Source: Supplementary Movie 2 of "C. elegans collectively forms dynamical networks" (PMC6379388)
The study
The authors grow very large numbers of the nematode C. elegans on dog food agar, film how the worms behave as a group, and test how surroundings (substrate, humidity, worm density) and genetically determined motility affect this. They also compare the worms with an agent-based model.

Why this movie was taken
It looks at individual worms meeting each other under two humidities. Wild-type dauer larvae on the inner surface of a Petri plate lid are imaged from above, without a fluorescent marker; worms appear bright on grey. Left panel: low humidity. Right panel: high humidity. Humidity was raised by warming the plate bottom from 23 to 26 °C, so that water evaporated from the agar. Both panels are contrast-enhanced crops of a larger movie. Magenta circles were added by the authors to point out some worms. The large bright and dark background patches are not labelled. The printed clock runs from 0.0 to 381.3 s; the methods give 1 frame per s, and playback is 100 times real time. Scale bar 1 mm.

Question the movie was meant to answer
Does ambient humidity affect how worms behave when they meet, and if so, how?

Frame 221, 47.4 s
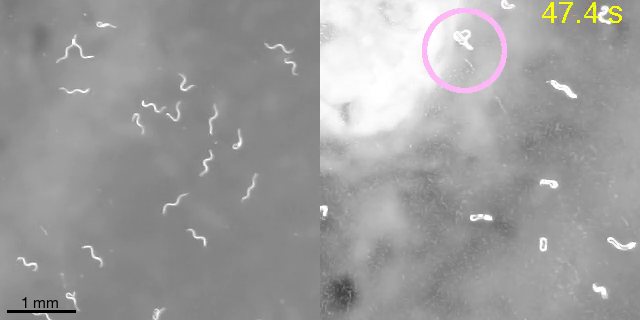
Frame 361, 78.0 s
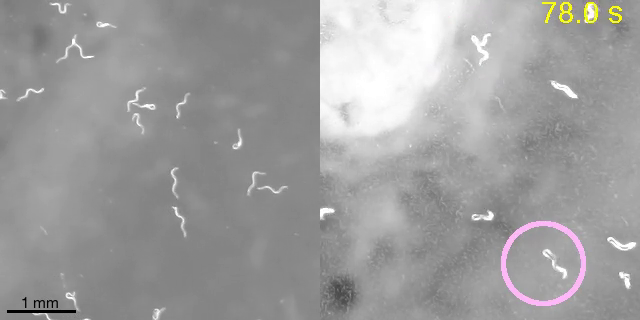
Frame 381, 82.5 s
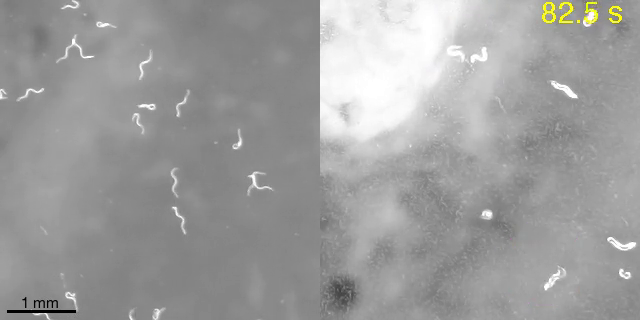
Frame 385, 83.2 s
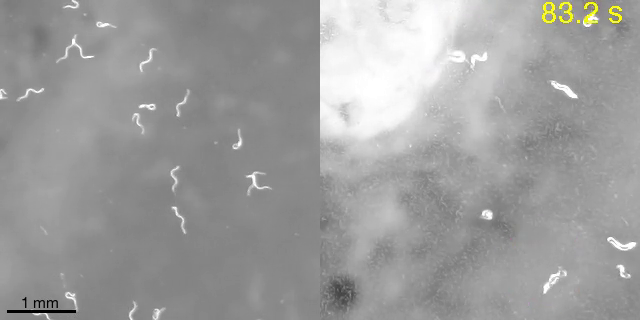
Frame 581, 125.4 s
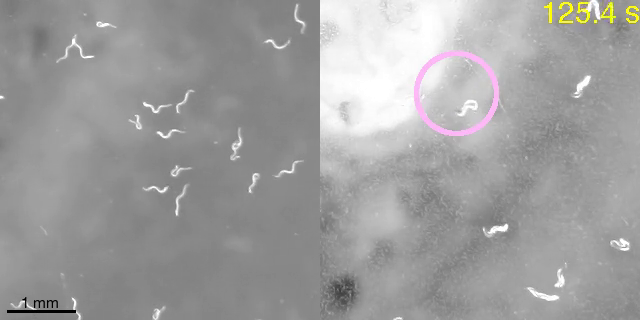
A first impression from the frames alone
The wet forms that stay in place may be swimming in small pools, not only held together by capillary force. Seen: the circled bodies change between ring, arch, S, zigzag and figure-eight from sample to sample and hardly travel. Nearby larvae in the same panel crawl at about 0.09–0.17 mm/s. Established: C. elegans in deeper water changes from a crawling to a swimming gait, with larger C-shaped bends and little grip on a surface. Inference: where the film is deep enough to float the body, bending no longer gives travel, so larvae would remain together even with weak adhesion between them. Visitors that keep their grip on the lid could then pass through. My notes did not consider this gait change. Image sampling of about 0.65–1 s is too slow to tell swimming from repeated folding.

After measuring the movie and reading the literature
Wet worm larvae writhe without getting anywhere
On one damp plastic lid a few worm larvae kept bending without travelling, including at least one with no other worm touching it, while other larvae crawled through or close by the same spots, so sticking to a partner is not always needed; why they fail to move, and whether they swim, is untested.

What causes the non-travel is not tested here: the movie gives no water depth, and about 0.65 s between images is too slow for swimming strokes.

The observation holds. Circled pairs in the wet panel fold through rings, arches and zigzags and stay put: 13 of 15 windows at the upper left moved at most 0.17 mm in 10 s, and 9 of 9 at the lower right at most 0.12 mm. One traveller, bending as much, covered about 1 mm. Persistent writhing without travel was found in 8 of 23 wet tracks, about four cases by position, and in 0 of 44 low-humidity tracks, whose halted worms are mostly quiet. Each humidity is one crop, so this is not a replicated effect.

One case was not circled. A single larva at the lower right writhes in place from the first frame, alone. A visitor passes over it, draws it about half a millimetre and lets go. A larva there, probably the same one, writhes alone again for over a minute. All 10 windows of the two lone periods show it. So a partner is not always needed, as the first reader suspected. The other lone resident, at the upper left, was quiet in 2 of 2 windows, so this rests on one larva.

A fixed pool is less well supported. A larva crawls straight through the upper-left pair and others pass close to the lower-right site, before the pair was there. The tight coils differ from swimming in water, which has longer wavelength and lower curvature than crawling. Overlap between successive images is the same for the lone larva as for fast wet worms (0.61, 0.60), although lower for writhers overall (0.55). Swimming is therefore not excluded. The bright patch is probably dog food on the agar.

I favour loss of traction in individual larvae, with capillary attachment added after contact, at about 40%. Against it, the lone larva is no fainter than fast worms, so deeper immersion is not shown; a tether remains possible; and at the upper left crawling larvae stopped only after meeting, which suits the authors' capillary view.

The paper explains the pairs by surface tension increasing with humidity. Its Fig. 3d shows a pair moving together in circles, so pairing need not stop movement. Figs. 2 and 3, both supplementary figures and the text passages read show no lone writhers, film depth or gait. Filming lone larvae at 20 frames per s with film depth mapped would decide it.

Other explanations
1. Swimming in small local pools (first reader): about 15%. For: non-travel without a partner. Against: crawling through or near the sites; persistence after displacement; rings, figure-eights and tight zigzags, whereas low-viscosity swimming has longer wavelength and lower curvature than crawling; overlap between successive images 0.61 for the lone larva and 0.60 for fast wet worms, no sign of faster bending. Not excluded: 0.65 s sampling aliases swimming strokes, the overlap test shows crawling periodicity only weakly, and the visitor may grip the lid beneath water. In slow writhing windows overall overlap is lower (0.55) than in fast wet worms (0.60), which goes slightly the swimming way. The bright patch is probably the dog food on the agar, not water (Fig. 2b caption).
2. Capillary attachment as sole cause (authors): about 25%. For: most writhing cases (3 of about 4) are pairs; at the upper left crawling larvae became a stationary pair after meeting. Against: the lone larva; the Fig. 3d pair kept moving together for at least 620 s, though round small circles.
3. Tethered, injured or coiling larvae: about 18%. For: fixed centre of occupancy, lone writher present from frame 1. Against: the upper-left crawlers that became residents.
4. Artefact or ordinary halting: about 2%. Low-humidity halted worms are quiet (0 of 44 persistent writhers).

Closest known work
Nearest, opened: PMC6379388 (source). Same: the circled pairs, attributed to surface tension that strengthens with humidity. Left as new: a lone larva that bends without travelling, and the count of persistent writhers (8 of 23 against 0 of 44 tracks).
PMC4277086 (opened in passages): crawling has short wavelength, low-viscosity swimming longer wavelength, lower curvature, higher frequency. Same: the gait criterion. Differs: L4 worms, no thin film on plastic.
PMC2430527 and PMC10939432: abstracts only; structured liquid chambers, and gaits through development.
From memory, not tested: classic studies of nematode movement against water-film thickness (Wallace; Gray and Lissmann). Searches did not retrieve them or a humid-lid equivalent.

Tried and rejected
Overlap against lag as a gait test: fast low-humidity crawlers show only a weak shoulder at lag 3 (0.455, 0.450), clearer in single tracks, so it cannot exclude swimming. Occupancy map for a tether: not decisive; the 0.97 peak in the second lone period belongs to a quiet neighbour. Contrast as a depth proxy: does not separate the lone larva from fast worms; dropped. Template match to Movie 3: failed. Low-threshold tracking of the lone larva swapped to a visitor after frame 241. My first draft gave too narrow a displacement range for the upper-left pair and said Movie 4 had been viewed; both are corrected here.

